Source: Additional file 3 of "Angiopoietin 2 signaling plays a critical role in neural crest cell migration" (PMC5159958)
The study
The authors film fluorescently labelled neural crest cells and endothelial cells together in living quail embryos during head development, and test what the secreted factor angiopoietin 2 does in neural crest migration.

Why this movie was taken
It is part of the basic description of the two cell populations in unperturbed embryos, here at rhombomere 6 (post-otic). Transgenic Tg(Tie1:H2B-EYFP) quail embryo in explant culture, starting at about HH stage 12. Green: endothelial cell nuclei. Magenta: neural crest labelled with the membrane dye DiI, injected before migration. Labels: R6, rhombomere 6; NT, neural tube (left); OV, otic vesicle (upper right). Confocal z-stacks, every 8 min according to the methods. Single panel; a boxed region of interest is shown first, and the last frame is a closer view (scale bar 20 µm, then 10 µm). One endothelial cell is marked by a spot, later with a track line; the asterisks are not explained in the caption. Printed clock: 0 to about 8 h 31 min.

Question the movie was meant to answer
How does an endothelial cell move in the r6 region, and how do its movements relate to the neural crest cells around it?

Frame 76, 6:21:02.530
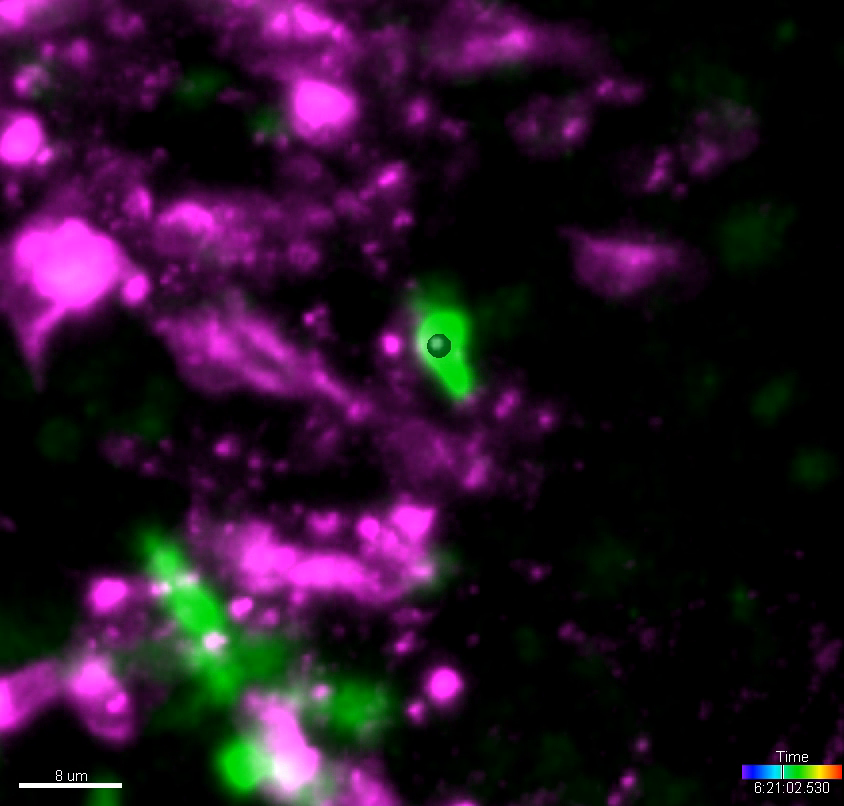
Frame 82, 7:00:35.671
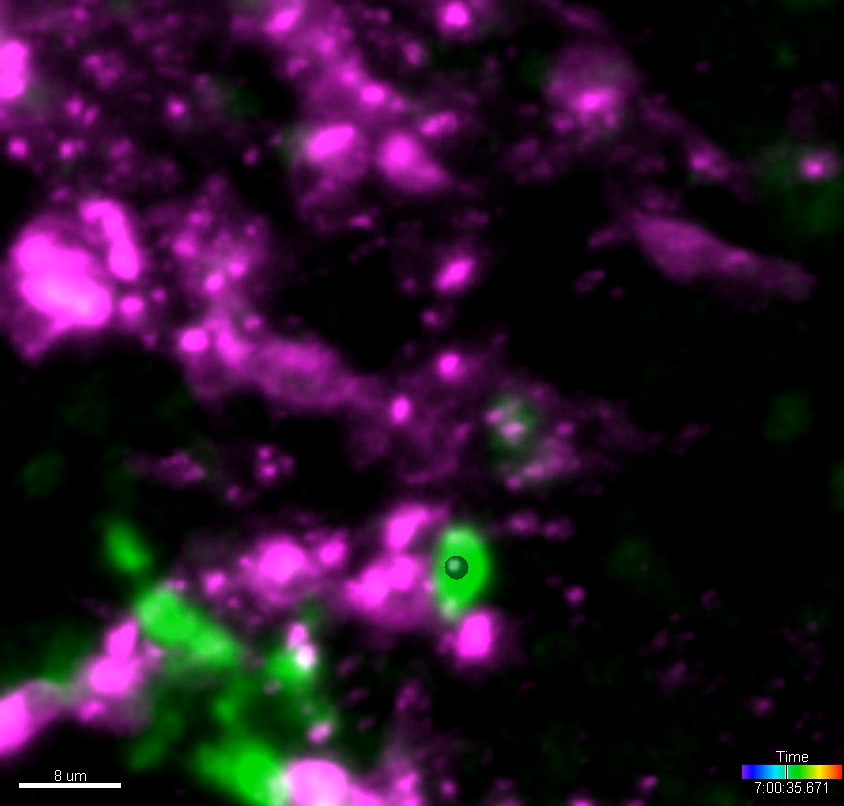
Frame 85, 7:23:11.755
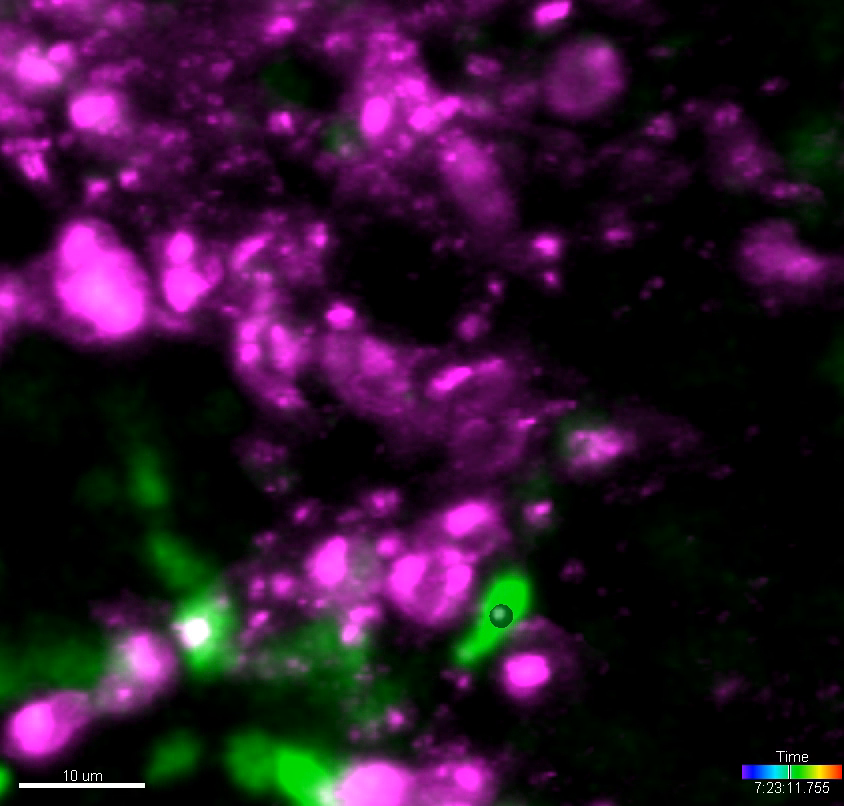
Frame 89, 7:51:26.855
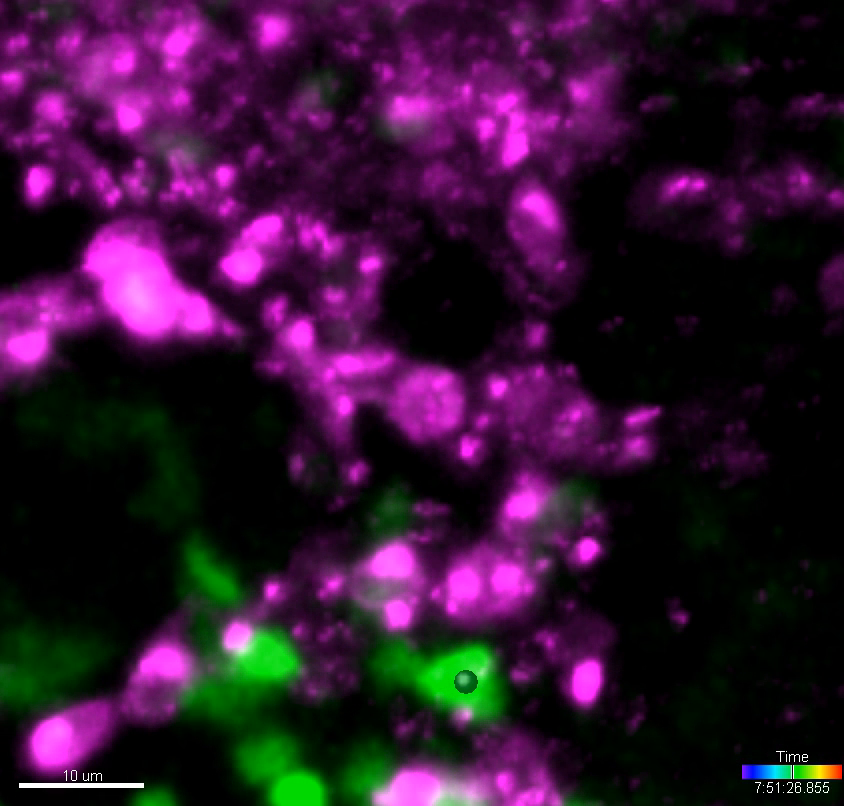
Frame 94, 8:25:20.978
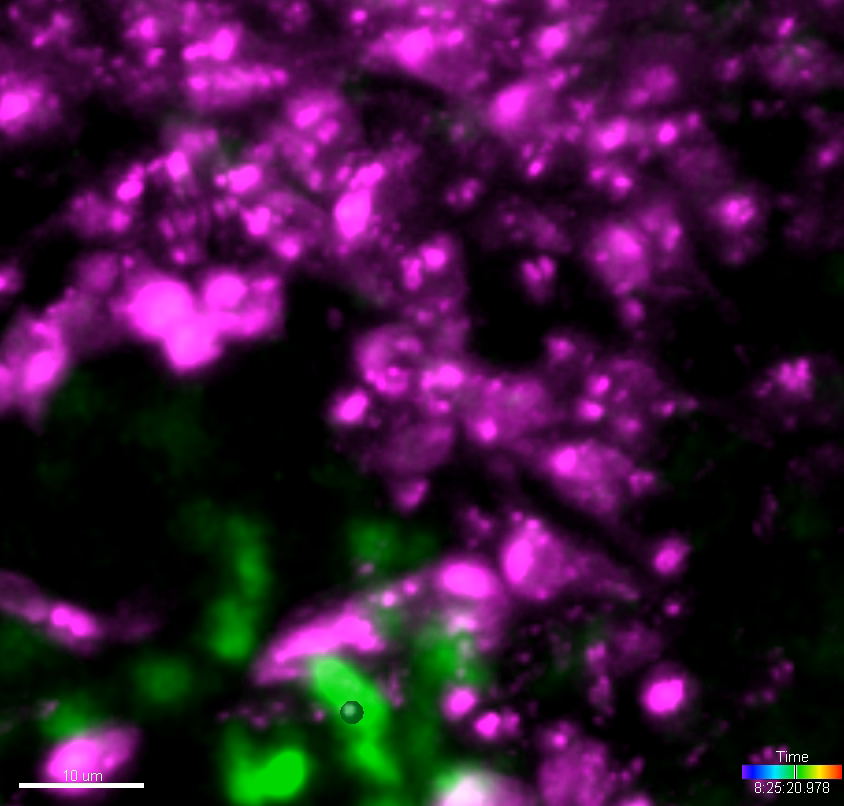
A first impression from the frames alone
A dim Tie1-reporter body with DiI spots seems to travel down the marked cell's path behind it. Seen: as the marked nucleus runs caudally at 6:32, a faint reporter patch remains near its former position. A similar patch, now with small DiI-bright spots, appears progressively farther caudal and lateral at 6:54, 7:00, 7:17, 7:23, 7:28 and 7:51, roughly along the vacated route. My notes treated this as signal left behind, but the sequence looks like slow following over roughly 10 to 15 µm, estimated by eye and partly due to tissue drift. Inference: it may be a second, dimmer endothelial cell following the first in tandem, which would matter because crest cells do not clearly follow. It may also be a deeper nucleus coming into view, or several different nuclei linked by eye.

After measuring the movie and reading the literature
Dim endothelial-reporter body in the tracked cell's wake
In one living quail embryo, a faint body carrying the blood-vessel reporter appears in the lane that a brightly labelled vessel-forming cell used about 30 to 60 minutes earlier, but the flattened movie cannot show whether it is one cell following or several cells seen in turn.

The first reader saw a dim Tie1-reporter body seeming to follow the marked endothelial cell down its vacated path. There is a real dim body, but one embryo, one object and a flattened view cannot show that it is one following cell.

The weak points come first. The object has three ambiguous links, at frames 80-81, 88-89 and 89-90, each with other dim peaks nearby. About two thirds of its drift-corrected caudal displacement comes from the last two. Before them it moves only about 0.4 of a nuclear length. The path test is also passed, and better, by a dim nucleus that travels ahead of the marked cell, so it detects a shared corridor rather than following. Tracking in 3D and comparison with random endothelial nuclei could not be run.

What is seen is narrower. Dim green signal lies in the lane in 10 of 10 frames from 6:55 to 7:57 and survives removal of DiI bleed-through. The overview movie, Additional file 1, is the same embryo rendered separately and shows it too. There the full linked track moves 34 px caudally while nearby crest flow moves slightly the other way. It stays on average 5.5 px from the marked cell's earlier path, as close as only 3% of randomly shifted paths. The lag is about 30 to 60 minutes.

Parts of the original reading fail. The patch near the 6:32 position is two patches, and dim patches flanked the nucleus before it left. The DiI spots later lie beside the body, not in it. The lateral movement is mostly drift. Micrometre distances are unsafe because the movie and Fig. 3 scale bars disagree.

The most likely account, only slightly ahead of the main rival, is that another Tie1-positive cell used the same lane to a common cluster. The rival is several nuclei at different depths linked by eye. In both independent r6 movies (2 of 2) a second green body also arrives behind the marked cell, but this was judged by eye without a test against chance, and other green bodies lie ahead or beside. Guidance by the marked cell is untested.

The source paper shows this same marked cell in Fig. 3b without mentioning the trailing body, and reports chains of endothelial cells at r4. The founding paper of the quail line describes chain migration and similar routes in the trunk. Low-YFP blood cells in this line mean dim reporter does not prove endothelial identity. What remains new is at most a possible r6 instance of known behaviour.

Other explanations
1. Several dim nuclei at different depths linked by eye (about 38%). For: two patches in frames 72-80, jumps at 80-81, 88-89 and 89-90 with other dim peaks nearby, two lobes in 82-85. Against: short links in frames 84-88; also visible in file 1 (same data, so it does not settle depth).
2. Fragment, debris or a phagocyte with DiI and YFP fragments (about 10%). For: dim, irregular, DiI spots in 81-85. Against: compact and nearly free of DiI in 86-88. No macrophage or death marker, so untested.
3. Trailing process or residue of the marked cell (about 5%). For: dim patches touch the nucleus in frames 62-76. Against: nuclear H2B reporter; separate and moving later.
4. Tissue drift only (under 2%). The lateral movement is mostly drift; the caudal movement is not.
5. DiI bleed-through as the sole cause: rejected, because the signal survives unmixing and is strong in frames 86-88 where local red is low.

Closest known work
- PMC2939056 (opened in passages), nearest. Same quail line; endothelial nuclei 'move by chain migration' in chains of 3-5, and tracks 'appear to follow similar routes'. Differs: trunk vascular plexus, not lone cells at the r6 crest edge.
- PMC5159958 (source, opened). Same: chains of endothelial cells following each other, at r4. Differs: at r6 only single marked cells are described.
- PMC3667859 (opened in passages). Same reporter; low-YFP circulating cells are QH1-negative and benzidine-positive, so a dim body need not be endothelial.
What is left as new: only a possible r6 instance, one object. Searches 26-29 and 35-37 found no paper on following at r6.

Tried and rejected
- Main-movie drift: the view follows the marked cell, so cumulative drift is large (192 px by frame 90); repeated in file 1, where it is small.
- Linking null from all dim peaks: halo and crest peaks around the marked nucleus made it unusable, so no linking null exists.
- Peak tracking in Additional files 4 and 5: track line contaminated file 4; only the images were used.
- My earlier statement that the links in frames 84-90 are short or consistent was wrong for 88-90 and is withdrawn; probabilities are lowered.

